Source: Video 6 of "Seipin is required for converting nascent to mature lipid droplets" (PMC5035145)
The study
The authors use Drosophila and human cells to ask what seipin, a protein of the endoplasmic reticulum (ER), does in lipid droplet formation. They feed cells oleic acid to induce droplets and compare cells with and without working seipin.

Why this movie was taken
It tests primary human fibroblasts. Left panel ("Control"): cells from an apparently healthy subject. Right panel ("Patient"): cells from a lipodystrophy patient with seipin loss-of-function mutations (p.T109Nfs*5 & p.P65Gfs*28). Red: cherry-LiveDrop, a transfected membrane hairpin probe that can sit in the ER and on forming lipid droplets. Green: BODIPY, a neutral lipid dye. Overlap looks yellow. Oleic acid was added immediately before live spinning disk confocal imaging. The caption states 10 s intervals for 30 min; the printed clock runs from 00:00 to 00:59 with no unit given, which does not clearly match. No scale bar is visible.

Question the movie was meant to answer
After oleic acid is added, how do the LiveDrop and BODIPY signals change over time in each panel, and do control and patient cells differ?

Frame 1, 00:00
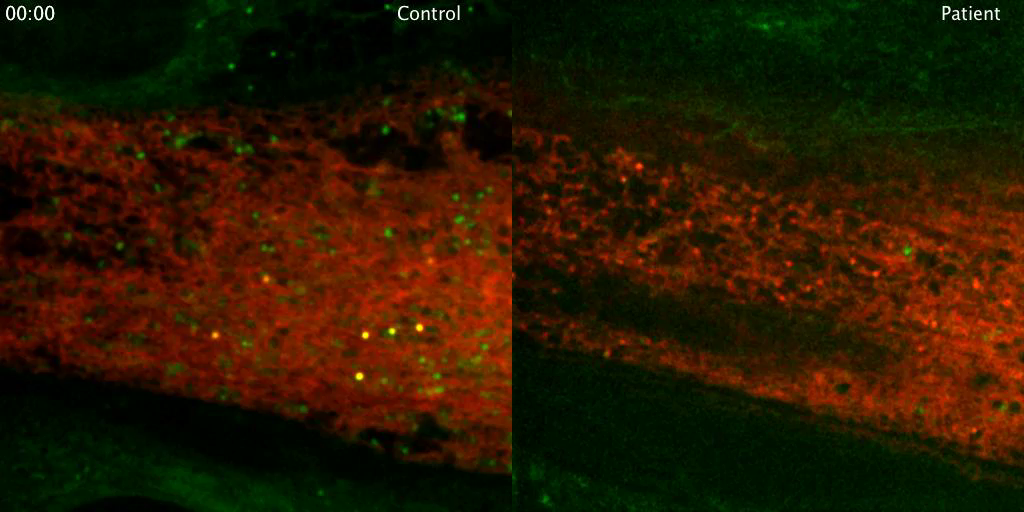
Each panel follows a transfected fibroblast whose ER is the factory for lipid droplets. From other work, ER enzymes esterify incoming oleate into triglyceride, which collects between the bilayer leaflets and buds toward the cytosol under a phospholipid monolayer. Seipin sits at ER-droplet contacts. LiveDrop's hairpin fits both bilayer and monolayer, so it can move from ER onto a forming droplet, while BODIPY reports the neutral lipid core. The test is whether fibroblasts lacking functional seipin still form droplets that gather both signals and grow.

Oleate has only just arrived, and LiveDrop is still mostly spread through the ER in both cells, as a dense meshwork in the control and a more open network in the patient cell. The control already holds a few compact spots rich in both LiveDrop and BODIPY, probably droplets that predate the feeding. Its many weaker BODIPY spots lack obvious LiveDrop, so they may be droplets without the probe or other dye-binding membranes. The patient cell has one clear BODIPY spot, without matching LiveDrop; its small LiveDrop-bright points lack BODIPY and could be ER junctions or lipid-poor early sites. With one cell each, differences in ER texture may reflect focal plane or expression rather than genotype.

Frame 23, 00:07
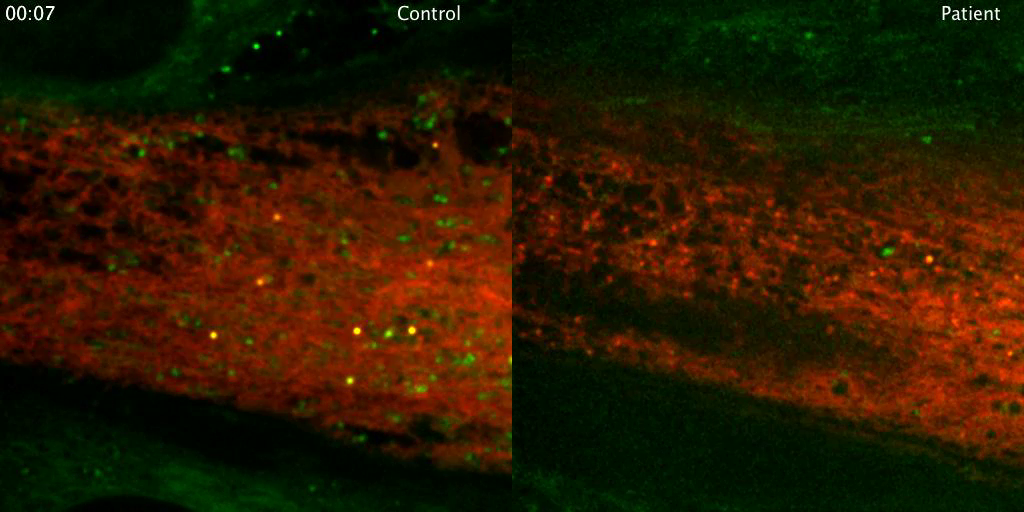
The control ER is beginning to turn incoming oleate into droplets, so far on a small scale. The handful of dual-positive spots from the start largely persists. The central one, LiveDrop-rich at 00:00, gains BODIPY within the first minute or so of the clock and then wavers, as expected if neutral lipid is filling its core, though focus also contributes. Two new LiveDrop foci appear by about 00:03 and last over several time points: one beside the dark gap near the cell's upper edge, the other in the ER above the central droplet. They are probably nascent droplets whose monolayer captures the hairpin. Some older spots dim and recover, so focus drift limits reading growth from brightness. Most BODIPY-only spots still recruit no LiveDrop.

In the patient cell, the LiveDrop-bright points keep shifting and mostly stay BODIPY-poor, fitting mobile ER junctions or very lipid-poor sites. One dual-positive spot appears touching the main BODIPY spot at 00:06, and in the next image a similar spot lies well clear of it, so a single small droplet may have moved rapidly along the ER or cytoskeleton; two bodies crossing focus would look alike. The main BODIPY spot itself remains LiveDrop-free. Without functional seipin, no clear wave of droplets has appeared, but the control's response is also too small to establish a difference.

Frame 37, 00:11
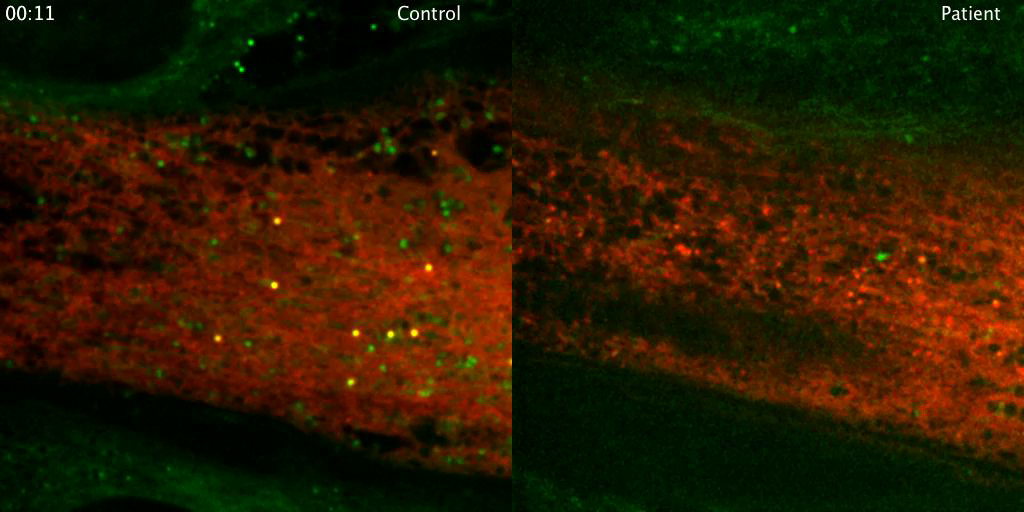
The control ER now appears to be filling individual droplets one at a time. The clearest case lies toward the right: a focus that already carried LiveDrop holds little BODIPY until about 00:10, then roughly doubles its BODIPY by 00:11 while its LiveDrop barely changes. That fits triglyceride swelling a core under a monolayer that had already collected hairpin, although part of so abrupt a step could be focus. The focus above the central droplet also jumps in both signals at 00:11 and needs to hold that level to count as filling. The central droplet brightens by 00:08, but only back to the level it had reached earlier. Likewise, the middle member of the lower-right trio carried both signals at the start, loses its LiveDrop from view at 00:05–00:07 and regains it by about 00:09; it probably slipped out of focus beside BODIPY-only neighbours. Most BODIPY-only spots still lack LiveDrop.

The patient cell shows no comparable conversion. Its LiveDrop points keep reshuffling, sometimes clustering briefly, without clearly gaining BODIPY, and its dual-positive spot dims and is only weakly visible at 00:11. This is consistent with lipid-poor sites failing to mature without seipin, but the control has barely added to its own droplets yet, and this is one cell each.

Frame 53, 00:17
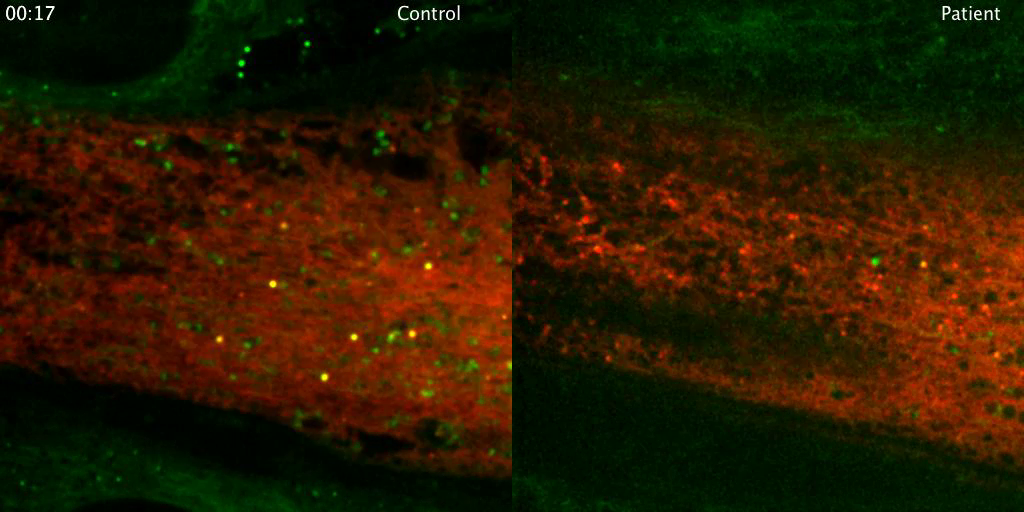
The control ER mostly maintains its existing droplets over this interval, with no clear wave of new ones. The right-hand focus keeps the higher BODIPY it gained by 00:11, which makes lipid filling likelier than a passing change of focus. The focus above the central droplet does not: its jump is gone by 00:12–00:13, and it stays modest in both signals. The central droplet keeps LiveDrop and BODIPY, as expected for a lipid core under a probe-bearing monolayer. The lowest droplet fades, then a bright dual-positive spot appears nearby at 00:17, probably the same droplet moving and refocusing. The middle member of the trio again shows less LiveDrop beside its BODIPY-rich neighbours, as expected if it drifts in and out of focus among BODIPY-only bodies.

The patient ER keeps remodelling: its LiveDrop-rich patches regroup within seconds to minutes and remain BODIPY-poor, fitting shifting tubules and junctions better than stable droplets. The dual-positive site near the BODIPY-only spot brightens by 00:13, then stays put and fluctuates through 00:17. This cell can therefore hold at least one small dual-positive structure, so the contrast with control is in number and brightness, not all-or-none. A thin strand with weak BODIPY is also visible beside the elongated ER gap; its shape suggests dye-binding membrane rather than a lipid core.

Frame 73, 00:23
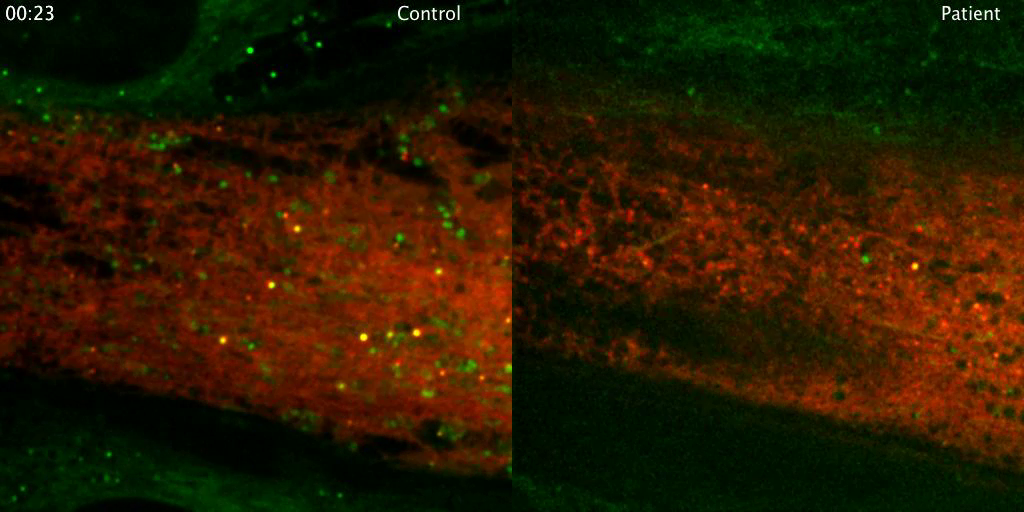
The control ER has begun to add droplets. Small foci carrying both LiveDrop and BODIPY start to multiply at about 00:18, and the dual-positive set grows from roughly 10 to 20 by 00:23, with many of the foci lasting over several images. Some are faint points near the lower-right BODIPY cluster, where LiveDrop is still the stronger signal, as expected if hairpin gathers on a young monolayer before much lipid shows. The focus above the central droplet is bright again by about 00:20 and now exceeds its usual earlier level in both signals, so it is probably filling with triglyceride. The lowest droplet fades by 00:20 and the upper-right one is dimmer, probably through focus.

The patient cell now sustains one clear droplet-like structure. The dual-positive site near its BODIPY-only spot brightens in both signals by about 00:19 and stays bright through 00:23, as expected if a lipid core is gaining triglyceride, though better focus could contribute. A second, weaker dual-positive point recurs beside the ER gaps further right. Losing functional seipin therefore does not block droplet formation outright in this cell. The neighbouring BODIPY spot dims but remains separate, so there is no sign of fusion. Elsewhere, LiveDrop-rich ER points keep regrouping and stay BODIPY-poor, and the cell shows no rise like the control's.

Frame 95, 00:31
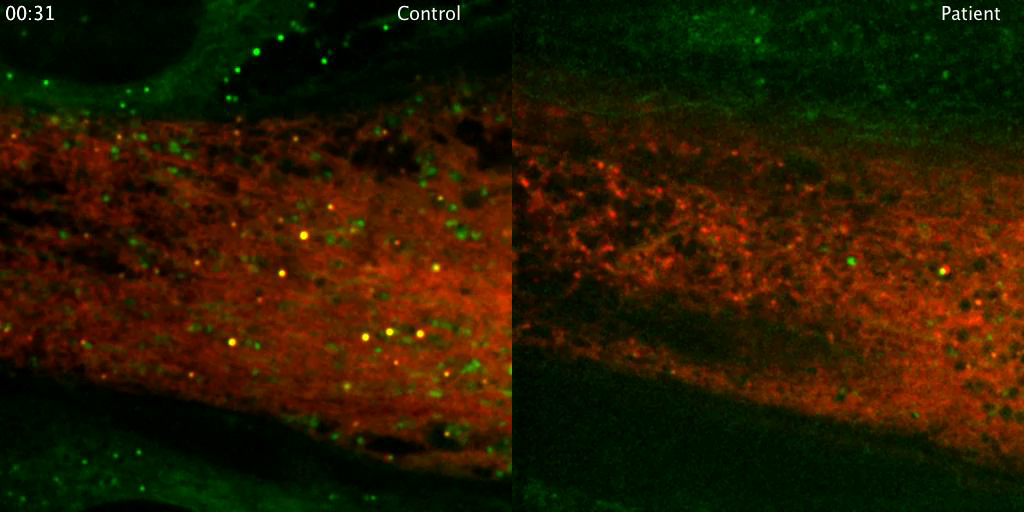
The control ER continues to add young droplets while its larger ones fill. The dual-positive set grows from about 20 to nearly 30 between 00:23 and 00:31, with new small foci in the upper ER, toward the left and beside the lower-right BODIPY cluster. The gradual, scattered rise fits local triglyceride lenses budding at many sites better than one shift of focus. The focus above the central droplet dips at 00:25, then becomes one of the brightest in both signals; its BODIPY is about twice its 00:06 level by 00:27. Since it first appeared by about 00:03, it is the clearest case of a new droplet maturing. The middle member of the trio also carries both signals steadily from about 00:26, though its earlier fluctuations mean that focus may account for this.

The patient cell shows no comparable rise. Its main dual-positive structure dims, then recovers by 00:29, and by 00:31 it has travelled away from the BODIPY-only spot, so the two are separate bodies. At 00:31 its LiveDrop sits ahead of its BODIPY along that path, probably because it moved between channel exposures. A weaker dual-positive point beside the right-hand gaps persists. LiveDrop-rich ER points still regroup without gaining lipid, and the difference in droplet number is widening.

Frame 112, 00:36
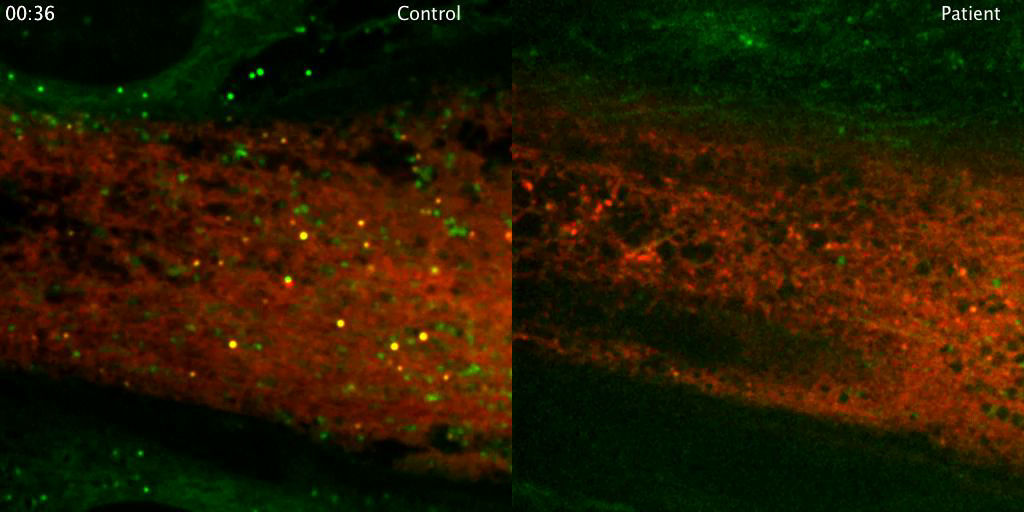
The control ER maintains its droplets while moving them, and adds only a few more small ones, from about 29 to 32 dual-positive foci. The left member of the lower-right trio travels away from its partners by about 00:33, then holds still and keeps both signals, so these droplets are separate bodies; it may be pulled along the cytoskeleton or carried by moving ER. The central droplet's BODIPY and LiveDrop are slightly offset at 00:36, probably because it moved between exposures. Two small LiveDrop foci to the right of the brightest droplet, both carrying some BODIPY, persist from about 00:33. They are candidate young droplets, though at least one may have drifted in from a nearby site.

The patient cell's main dual-positive structure completes its run toward the right-hand ER gaps by about 00:32 and stays bright there through 00:34. It then weakens, but a faint LiveDrop-rich spot remains at the same place at 00:36. The BODIPY-only spot also weakens then, soon after being bright at 00:35, so defocus is likelier than lipolysis for both. The second, weaker dual-positive point beside the gaps is still there. LiveDrop gathers into a dense ER patch without BODIPY, conspicuous at 00:36, which suggests membrane rearrangement rather than neutral lipid storage.

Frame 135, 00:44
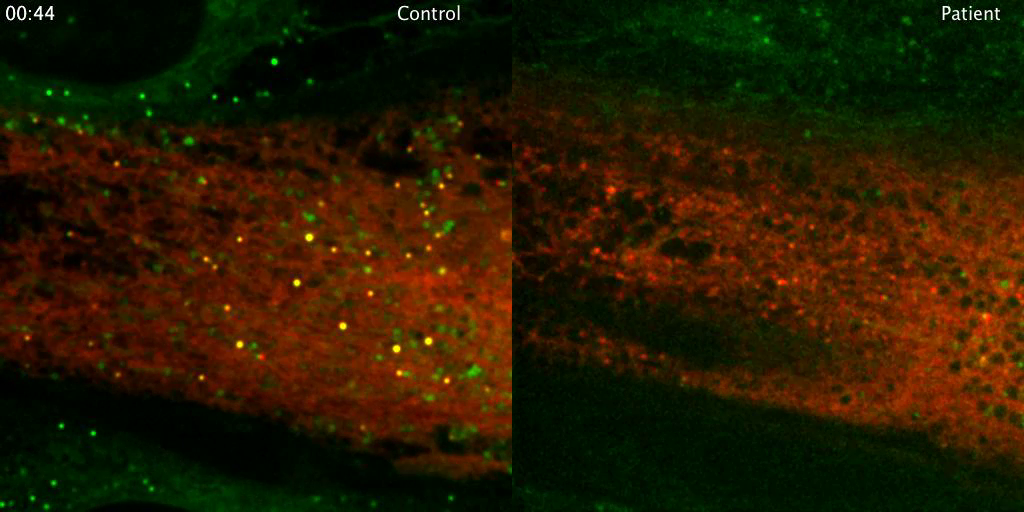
The control ER keeps adding young droplets to its established set. Foci carrying both LiveDrop and BODIPY rise steadily from about 32 at 00:36 to over 40 by 00:44, when they are scattered through the central and upper-right ER. At least two, one below and right of the brightest droplet and one left of the central droplet, persist from 00:41, as expected if local triglyceride lenses are budding and capturing hairpin. A focus shift could reveal some that already existed, but the gradual rise argues against that as the main cause. The larger droplets change little. The central one almost vanishes at 00:40 and is bright again by 00:44, so it probably left focus.

The patient ER shows no comparable increase. Its main dual-positive structure remains beside the right-hand gaps, with both signals distinct again at 00:38 and about 00:41, and its BODIPY-only spot is bright over the same period. Both then drop from view in the same image, which points to a change of focal plane rather than loss of lipid. LiveDrop points keep regrouping without clear lipid gain, while a mixed BODIPY and LiveDrop site becomes steady among the lower right gaps. The round ER gaps lack BODIPY cores, so they are probably other organelles or vacuoles rather than droplets.

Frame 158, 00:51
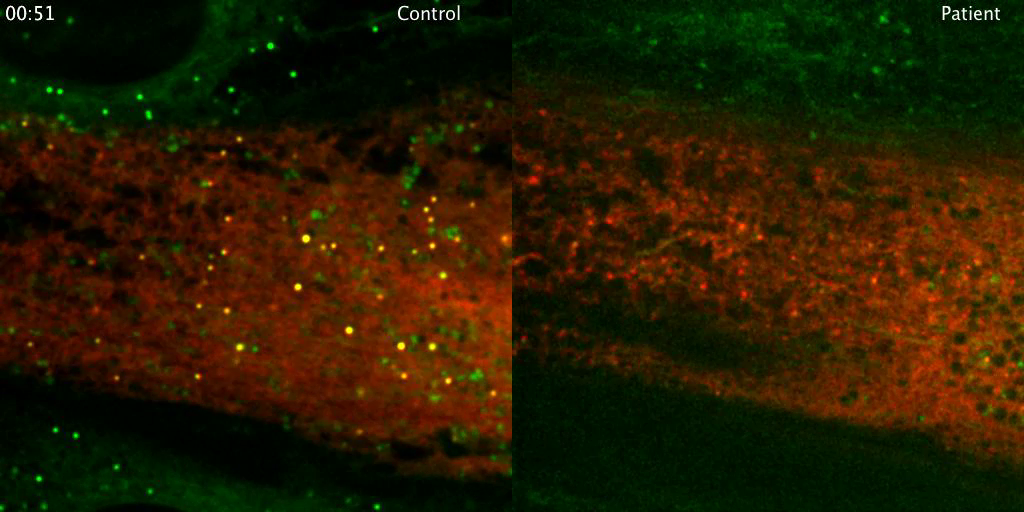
The control ER is holding on to its young droplets, which strengthens the case that they are real new stores. Small foci carrying both LiveDrop and BODIPY stay numerous through 00:51, including the short column in the upper-right ER and a pair beside the brightest droplet, but their number now levels off at about 45. A brief focus shift would not sustain them this long, though it could still have revealed older ones. The larger droplets shift little and show no clear growth or fusion, although their signal is close to the display limit; new lipid may be going to many sites. The BODIPY-only spots inside this cell have not multiplied alongside the dual-positive foci since the start, so many are probably other dye-binding organelles or droplets outside the focal plane rather than products of this feeding.

The patient ER converts few, if any, of its LiveDrop-rich points into stable droplets. One exception sits among the lower right ER gaps, where a site rich in BODIPY with overlapping LiveDrop persists throughout this interval. It is irregular, so it could be a small droplet or a cluster of dye-binding membranes. The thin strand with weak BODIPY beside the narrowing ER gap also persists, and its shape suggests a mitochondrion or ER tubule rather than a lipid core.

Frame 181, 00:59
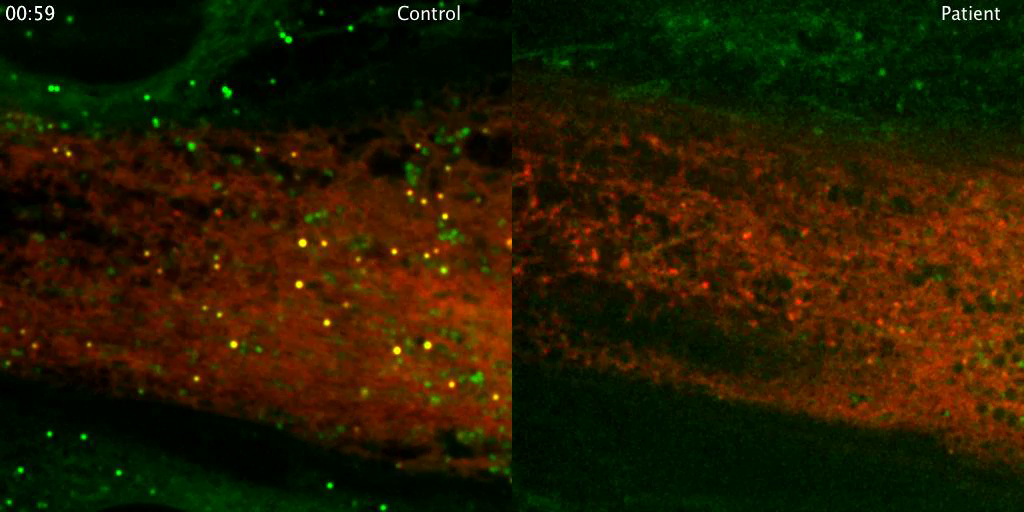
The control ER ends the movie with a dispersed set of lipid stores, while the patient ER still has no comparable set. In the control, about 40 foci carry LiveDrop and BODIPY at 00:59, including those in the upper-right ER and several along the upper margin. The droplet that left the lower-right trio at about 00:33 makes a second abrupt run, left and toward the upper margin, at 00:55 and then stays put; long pauses broken by brief runs suggest motor-driven transport or ER movement. The brightest droplet dims sharply at 00:55 but is bright again within a few images, so defocus is likelier than lipolysis. The pair beside it becomes one spot by 00:54; fusion is possible, but so is one leaving focus.

In the patient cell, LiveDrop points keep regrouping without stable BODIPY gain. The mixed BODIPY and LiveDrop site among the lower right gaps lasts until about 00:57 and is weak at 00:59; other BODIPY spots there are briefer. Other work describes tiny as well as supersized droplets in seipin-knockout cells, and stresses that sensitive markers are needed to see them [PMC9935593]. Some points could therefore be droplets too lipid-poor for BODIPY to reveal rather than ER junctions. The contrast fits impaired maturation, but rests on one cell each.

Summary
Fibroblast ER converts oleate into triglyceride, which collects between its leaflets and buds as lipid droplets. LiveDrop can follow from ER onto the droplet monolayer, while BODIPY reports the lipid core. From other work, seipin acts in droplet nucleation and growth at ER-droplet contacts [PMC9935593].

The control cell began with about six clear dual-positive droplets at 00:00, which probably predated feeding. A few LiveDrop foci gained BODIPY over the first third of the movie. From about 00:18 the dual-positive set grew steadily, from roughly 10 foci to 20 by 00:23, nearly 30 by 00:31 and about 44 by 00:44, then levelled off. Established droplets mostly persisted, with occasional abrupt runs; most disappearances reversed, so were probably defocus.

The patient cell's LiveDrop-rich points regrouped throughout, mostly without BODIPY. Its count of dual-positive spots stayed at about five, part of it chance overlap. One clear droplet-like structure lasted from about 00:06 to 00:41, and weaker dual-positive sites persisted beside the right-hand ER gaps. Its ER kept remodelling without building a comparable droplet population.

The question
The movie answers this partly. In the control, LiveDrop shifts from mostly reticular ER toward compact foci that also carry BODIPY, rising about fourfold or more between 00:17 and 00:44. In the patient cell, LiveDrop forms bright, changing ER points that stay BODIPY-poor, present from the start and not clearly increasing. A few dual-positive sites are exceptions.

The two cells clearly differ, and the difference fits impaired droplet maturation without functional seipin. The paper's companion SUM159 movie shows the same contrast in dual-positive foci, but there the LiveDrop-only points also become more numerous in knockout cells. Whether the patient's points are arrested droplets or ER junctions remains unresolved. One transfected cell per genotype, different ER texture and focus drift prevent firm conclusions about cause. The 181 images fit 10 s intervals for 30 min, so the printed clock, if read as minutes, would run about twice too fast; rates are uncertain by that factor.

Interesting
1. Control neighbours with little LiveDrop gain compact BODIPY spots alongside the transfected cell, already by 00:17 and about three- to fourfold by 00:44. Neighbours in the patient panel also gain some, but these are fewer, over a more diffuse background. Droplet formation probably does not depend on the probe, and the contrast may extend beyond the transfected cells. Confidence is moderate for the first point and low for the second; count droplets in untransfected cells from several donors, with seipin re-expression.

2. The brightest control droplet at the end was not among those visible at 00:00. It appeared by about 00:03, roughly doubled its BODIPY between 00:06 and 00:27, then changed little, while most later sites stayed small. An early start may give a droplet the advantage, or new sites may compete for triglyceride. Confidence is moderate for two size classes and low for the cause, since bright droplets are near the display limit; pulse-chase with two fluorescent fatty acids, imaged in three dimensions, could show where new lipid goes.

3. The patient ER has round, BODIPY-poor gaps toward the right. A few are present at 00:00, and they become more numerous from about 00:20, roughly 9 to 15 or more by 00:44. They could be endosomes, vacuoles or mitochondria, perhaps reflecting lipid stress. They are clearly visible, but a link to seipin is a guess, and focus may reveal them. Organelle markers, with and without oleate or rescue, would test it.

